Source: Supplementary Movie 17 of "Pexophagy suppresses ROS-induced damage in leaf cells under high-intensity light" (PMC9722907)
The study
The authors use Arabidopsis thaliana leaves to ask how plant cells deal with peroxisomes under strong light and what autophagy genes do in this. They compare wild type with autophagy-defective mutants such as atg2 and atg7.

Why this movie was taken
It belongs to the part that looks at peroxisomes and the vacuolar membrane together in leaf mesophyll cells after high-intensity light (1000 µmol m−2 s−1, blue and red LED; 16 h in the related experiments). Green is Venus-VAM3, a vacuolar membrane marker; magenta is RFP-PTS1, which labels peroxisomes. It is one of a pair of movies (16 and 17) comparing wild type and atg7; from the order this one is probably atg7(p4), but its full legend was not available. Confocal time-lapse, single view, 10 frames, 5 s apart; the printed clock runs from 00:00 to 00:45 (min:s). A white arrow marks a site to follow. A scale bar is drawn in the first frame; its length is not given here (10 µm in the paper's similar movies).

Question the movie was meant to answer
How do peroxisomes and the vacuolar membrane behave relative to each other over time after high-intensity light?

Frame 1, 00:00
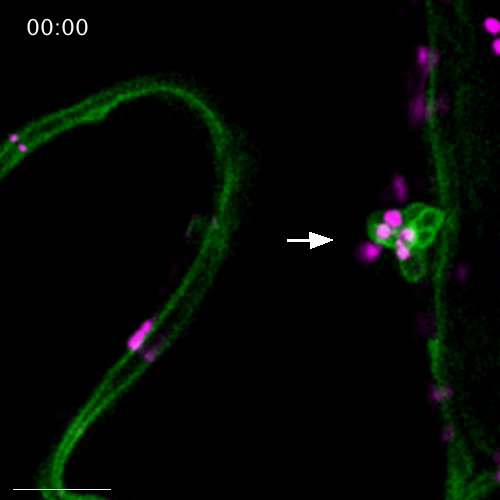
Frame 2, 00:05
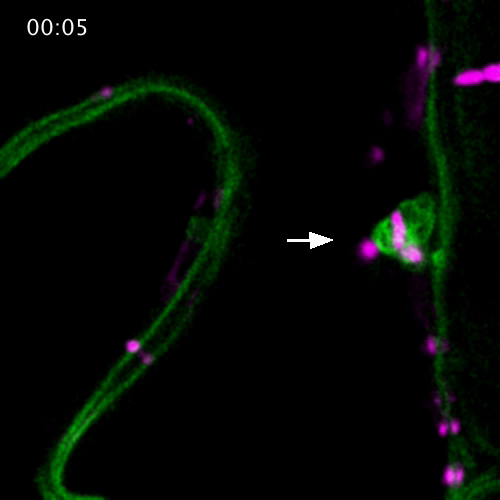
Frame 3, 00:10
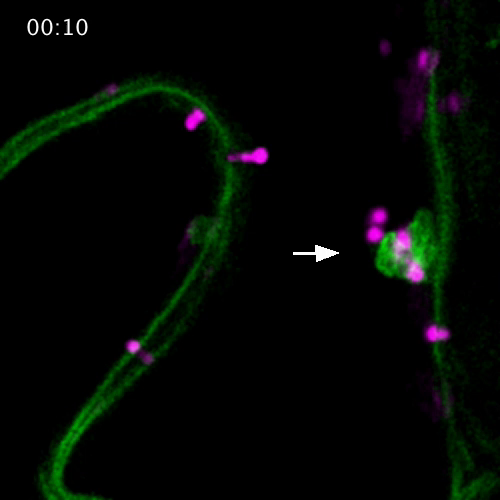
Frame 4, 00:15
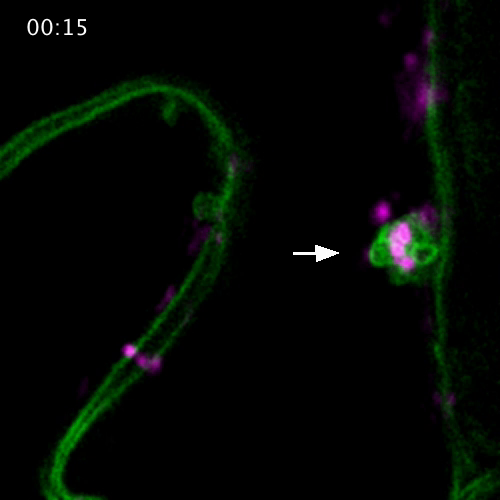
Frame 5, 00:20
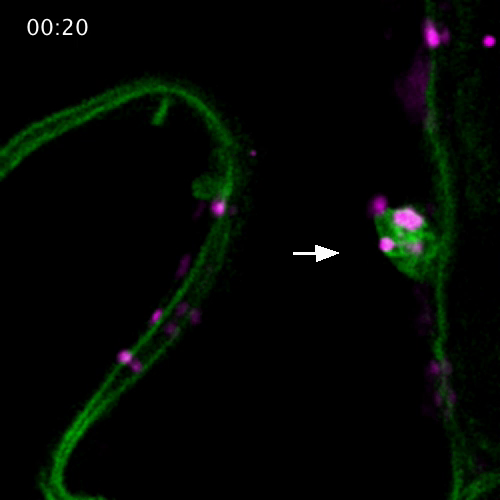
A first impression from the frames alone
Peroxisome group goes from partly exposed to bordered on all sides by VAM3 while the knot compacts. Seen: at 00:00-00:10 peroxisomes lie across or at the edge of a loose VAM3 mesh. At 00:30 a ring surrounds the tip peroxisome, and at 00:35 a group protrudes again. At 00:40-00:45 the whole group sits inside a smaller, rounder knot with VAM3 along its outer edge. Peroxisomes in the knot carry overlapping VAM3 signal, while nearby ones outside do not. Inference: reversible cupping may precede a more complete tonoplast wrap, like microautophagy that stalls before scission. If this is atg7, wrapping would not need ATG8 lipidation. Tilt of a folded membrane, or the group rolling inward in one optical section, could look the same.

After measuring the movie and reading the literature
Folded vacuole membrane rounds up around peroxisomes
In one atg7 mutant leaf cell, a folded knot of vacuole membrane holding several peroxisomes looks smoother and rounder over 45 seconds in a single optical section, while its covering of their edges goes up and down, so progressive wrapping is not shown.

First, the limits: this is one knot in one cell, ten frames, one optical section. Closure in 3D, volume and scission cannot be tested, and there is no second atg7 leaf-cell movie with this marker.

Plant vacuoles throw folds of their membrane inward, making 'bulbs'. The source paper says that in atg7 such folds ('vacuolar cavities') surround peroxisomes, and reads this as microautophagy that cannot finish. The first reader proposed that the movie catches the wrapping itself. The legend confirms atg7(p4), but gives 100 µmol light, not 1000.

The knot does round up in section: solidity goes from 0.84 to 0.98, and at 00:45 a VAM3 rim borders the group. The overlap is real: peroxisomes in the knot carry green of 86-148, those beside it 2-25. It is there from the first frame, so association does not begin during the clip.

Measures of wrapping disagree. In favour, peroxisome area outside the knot outline falls from 18% to 0%. Against, the share of peroxisome edge with no VAM3 just outside shows no trend: 0.24, 0.08, 0.15, 0.03, 0.30, 0.20, 0.18, 0.31, 0.11, 0.03, robust to threshold and reach. Frame 4 is as covered as frame 10, and frame 8 is the barest. Compaction appears only at low thresholds, mostly late, and RFP area in the section also falls, as expected if material leaves the plane.

Wild-type Movie 16 shows that one bulb without lasting peroxisome cargo can also round and unround. But with matched segmentation only 0 of 31, 1 of 31 and 5 of 25 wild-type windows rise as steadily. The control shows that rounding does not require cargo; it does not explain this case away.

I favour a moving, folded bulb with held peroxisomes, sampled by one plane (about 65%, inferred). It has empty loops and is 1.7-2.4 times as bright as the tonoplast, like described bulbs. Stalled wrapping remains possible (about 22%).

The static result is the paper's own: legend, Figs 5-7 and Supplementary Figs 26-27 report surrounded and unsurrounded aggregates and no assimilation in atg7; Supplementary Fig. 27 already shows clusters over time on isolated vacuoles. ATG7-independent vacuolar engulfment is known for chloroplasts. What I did not find in print is edge cover followed over time in a leaf cell, which here rests on one knot. Fast 3D stacks of many pockets would decide.

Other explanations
1. Progressive tonoplast wrapping that stalls before scission (first reader). For: steady solidity rise, more than nearly all WT windows; falling uncovered area; full rim at 00:45; isolated atg7 vacuoles hold wrapped, unassimilated aggregates. Against: no trend in edge exposure, frame 4 about as covered as frame 10; the clip ends there; 1 knot. About 22%. That wrapping occurs without ATG7 is the authors' own conclusion.

2. Rotation or tilt alone. For: pairs 4-5 and 6-7 match better after 70 or 30 degree in-plane rotation (0.72 vs 0.60; 0.69 vs 0.60). Against: 7 of 9 pairs are best at 0-10 degrees, with imperfect match. Out-of-plane tilt untested. About 11% as sole cause; probably contributes to the leading explanation.

3. Bleed-through, drift, splice. Against: outside peroxisomes have green 2-25, drift at most 2 px, no duplicates. Under 2%.

4. Bulb promoted by dimerising Venus: proposed in general for GFP/YFP tonoplast markers. It concerns why the knot exists, not the change during the clip. Untested.

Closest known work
Nearest: PMC9722907 (source; opened). Same movie, structure and genotype, and the same conclusion of enclosure without assimilation; it gives static frequencies plus isolated-vacuole time-lapse. Left as new: only the edge-cover time course of one knot.

PMC4411111 (opened, passages): bulbs are highly dynamic, multilayered, 1-10 µm, continuous with the tonoplast, may contain organelles. No peroxisome wrapping sequence in the passages read.

PMC10156165 (opened, passages): tonoplast invagination round NBR1-marked chloroplasts after high light, and vacuolar delivery also in atg7. Different organelle; uptake completes.

PMC6901504 (opened, passages): tonoplast-derived microautophagic vesicles in starved roots; reduced in atg2, atg5, atg7; cites ATG-independent tonoplast engulfment of anthocyanin.

PMC3986517 and PMC11542923: search openings only, not opened.

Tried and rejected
Monotonic wrapping at the peroxisome edge: no trend over thresholds and reaches, although uncovered area does fall. Volume loss: area decline vanishes at higher thresholds. In-plane rotation as sole cause: 7 of 9 pairs best at 0-10 degrees. Bleed-through, drift, duplicates: excluded. My earlier claim that WT Movie 16 makes the rounding ordinary was too strong and is withdrawn in that form: under equal segmentation few WT windows match it. My earlier brightness of 2-3 times is corrected to 1.7-2.4. The first segmentation lost a faint loop in frame 1; replaced in a check. WT bulb segmentation is rough where a stalk attaches or the bulb is dim; shape change was checked by eye.

